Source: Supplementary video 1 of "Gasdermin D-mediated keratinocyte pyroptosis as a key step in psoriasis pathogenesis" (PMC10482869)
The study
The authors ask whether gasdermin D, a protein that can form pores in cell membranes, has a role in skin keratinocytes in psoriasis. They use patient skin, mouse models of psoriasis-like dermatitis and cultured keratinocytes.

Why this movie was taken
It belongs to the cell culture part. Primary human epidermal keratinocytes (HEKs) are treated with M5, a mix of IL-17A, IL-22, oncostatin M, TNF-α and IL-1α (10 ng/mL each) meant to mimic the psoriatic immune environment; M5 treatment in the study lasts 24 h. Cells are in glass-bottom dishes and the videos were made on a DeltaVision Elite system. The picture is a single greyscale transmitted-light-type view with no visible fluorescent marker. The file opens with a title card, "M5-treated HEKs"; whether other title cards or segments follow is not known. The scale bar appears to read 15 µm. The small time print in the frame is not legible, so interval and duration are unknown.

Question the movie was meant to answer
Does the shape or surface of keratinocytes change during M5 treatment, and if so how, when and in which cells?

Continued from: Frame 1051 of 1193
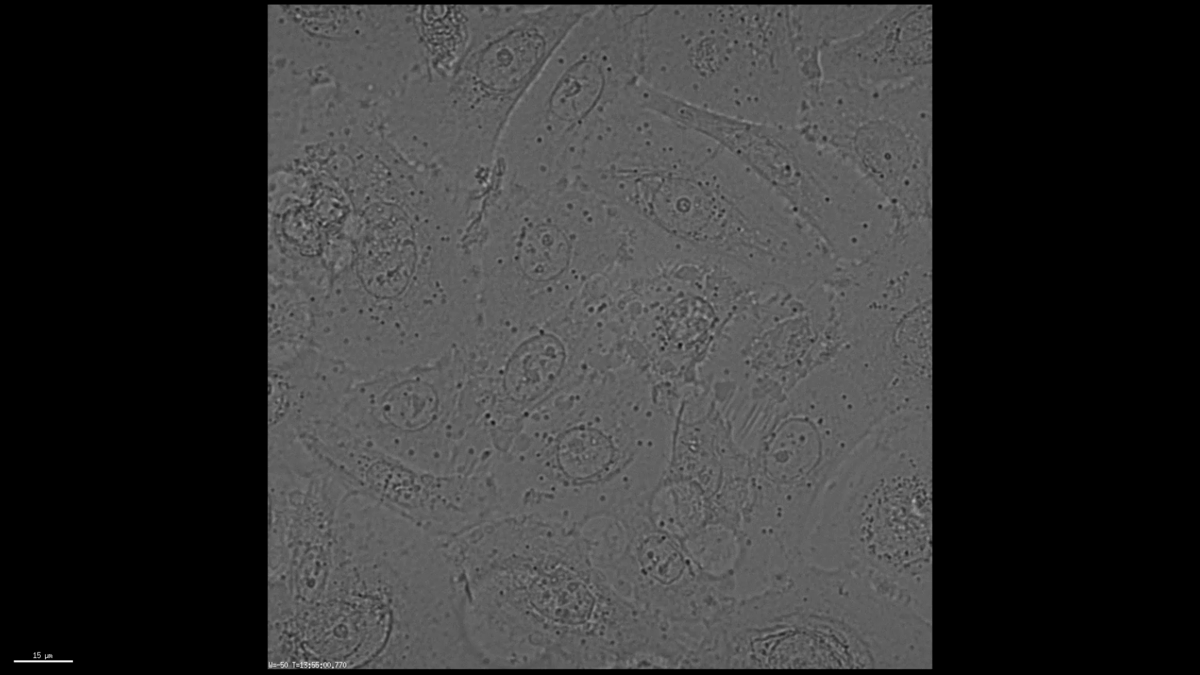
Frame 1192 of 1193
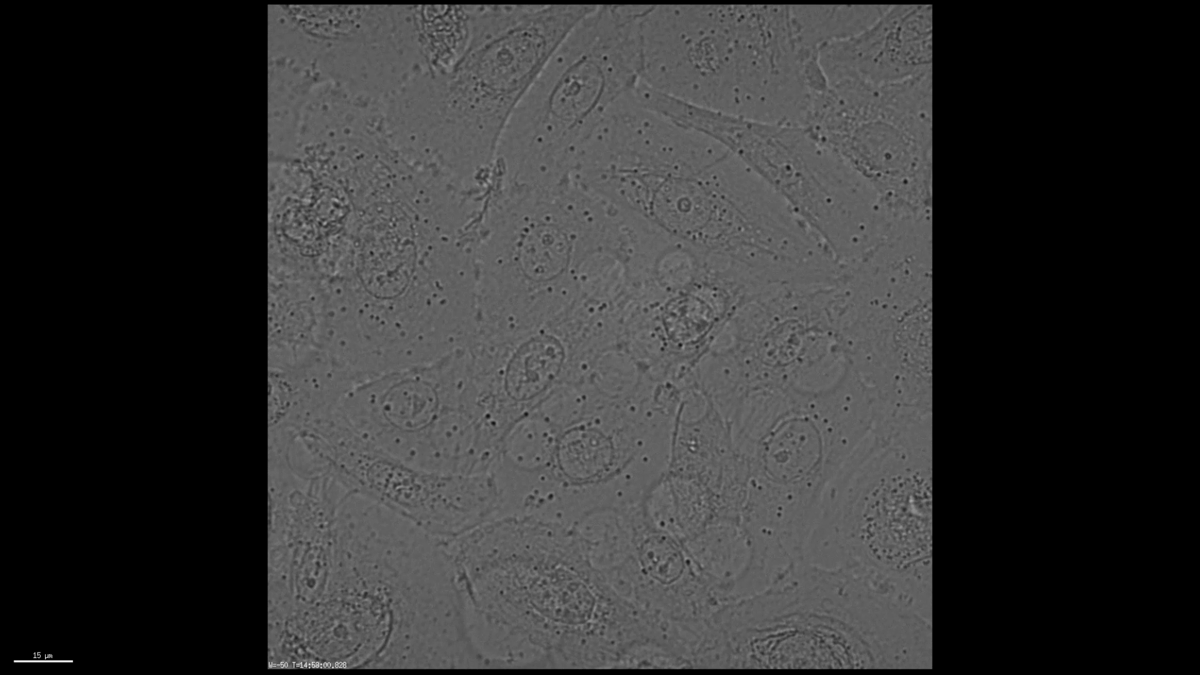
The keratinocyte cluster around the central cell has now ballooned. Over about 63 minutes by the clock, faint bulges give way to smooth, pale spheres beside several nuclei, the first within about 10 minutes and most by mid-interval. The one left of the lower nucleus reaches about 12 µm and then slows, and the right neighbour's reaches roughly 14 µm. The dark bodies that faded earlier were therefore probably diluting with water as membrane lifted, rather than simply emptying. The central cell's nucleus becomes coarse and dark-rimmed, perhaps with clumped chromatin, whereas several ballooned cells keep oval nuclei.

The compact bodies' pale spheres widen slightly and fade gradually, leaving a coarse granular mass. The narrow cell's two lower balloons part ways: the left reaches about 14 µm while the right shrinks to about 6 µm, so one region of membrane can lose fluid or be taken back while another still swells. The upper right cell stays granular with a faint nucleus and no balloon. The lower granular cell's balloon is still traceable at about 25 µm.

Ballooning now involves a cluster, favouring local spread or shared susceptibility. This fits pyroptosis, but neither gasdermin D pores, lysis nor dependence on M5 is shown here.

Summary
Keratinocytes form a barrier by adhering to glass and neighbours and by supporting their membrane with cortical actin and keratin. Here that support failed in some cells under M5, and membrane lifted into fluid-filled balloons. The on-screen clock runs from 06:33 to 14:57; its zero relative to M5 is unknown.

The sheet was mostly intact at first view (frame 61). The narrow cell's border broke up by 07:25 (178), dark blebs followed by about 07:34, and these paled into balloons by about 08:30 (328). The lower granular cell followed, with balloons by 09:12 (418). A third cell ballooned from about 10:22 (601) and its balloon faded as it widened (655). From about 11:30 a spindle-shaped neighbour bulged at its tip, and by about 12:50 a cell at the edge of the view and one between the first two had ballooned (829-910). From about 13:10 (955) the margins of the central cluster failed, and pale balloons followed from about 14:05 (1192).

Water probably entered through pores or failing ion control, opposed by membrane tension and perhaps repair. The lower granular cell's balloon grew slowly for hours, from about 11 to 25 µm, and was still traceable at the end. Many cells kept clear oval nuclei.

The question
The movie answers it partly. Keratinocyte shape and surface do change during M5 treatment: edges become beaded or ragged, dark blebs of 3-4 µm often form, then smooth, pale balloons appear, some reaching 10-25 µm. Frames 178 and 328 show onset, 493 established balloons, 601 rapid appearance, 910 the change from dark blebs to a pale balloon, and 1192 the later cluster. Onset is asynchronous: scattered cells first, adjacent cells later, while others never clearly balloon.

Slow, persistent ballooning is unlike classical apoptosis and resembles pyroptotic cells that do not rupture (PMC9754625), but necroptosis and secondary necrosis remain possible, and some pyroptotic cells flatten rather than swell (PMC5752838). In the paper's companion movie of M5-treated cells, ballooned cells take up propidium iodide, which supports membrane leakage there but was not tested here. Without an untreated control or a gasdermin D-deficient comparison, the movie cannot show that M5 or gasdermin D causes it, or that cells lyse.

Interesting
1. Two balloons on the narrow cell diverged: one grew to about 14 µm while the other shrank from about 10 to 6 µm (955-1192). This could mean local resealing and uptake, perhaps by ESCRT, or slow leakage through a local tear. The divergence is fairly certain; repair is a guess. Image a membrane-impermeant dye with tagged CHMP4B, then deplete CHMP4B.

2. Ballooning became clustered: the cell between two ballooned cells failed next (811-955), then the central group (1192). Injured cells might release ATP, IL-1α or other signals, or pass ions through gap junctions; neighbours might simply share a differentiation state. Clustering is moderately certain, spread is not. Test nearest-neighbour timing across many fields, laser-injure single cells, and block gap junctions or purinergic receptors.

3. Round, dark granules become more conspicuous in thin cytoplasm, including cells without balloons (compare 493 with 1192): strongly dark spots rise about threefold across the field. They might be lipid droplets or swollen endolysosomes, suggesting altered metabolism or trafficking before or without ballooning. I am moderately sure of the increase, since slow focus drift and cell thinning could contribute, and unsure of identity. Stain with BODIPY and a lysosomal dye, using refocused z-stacks and untreated controls.

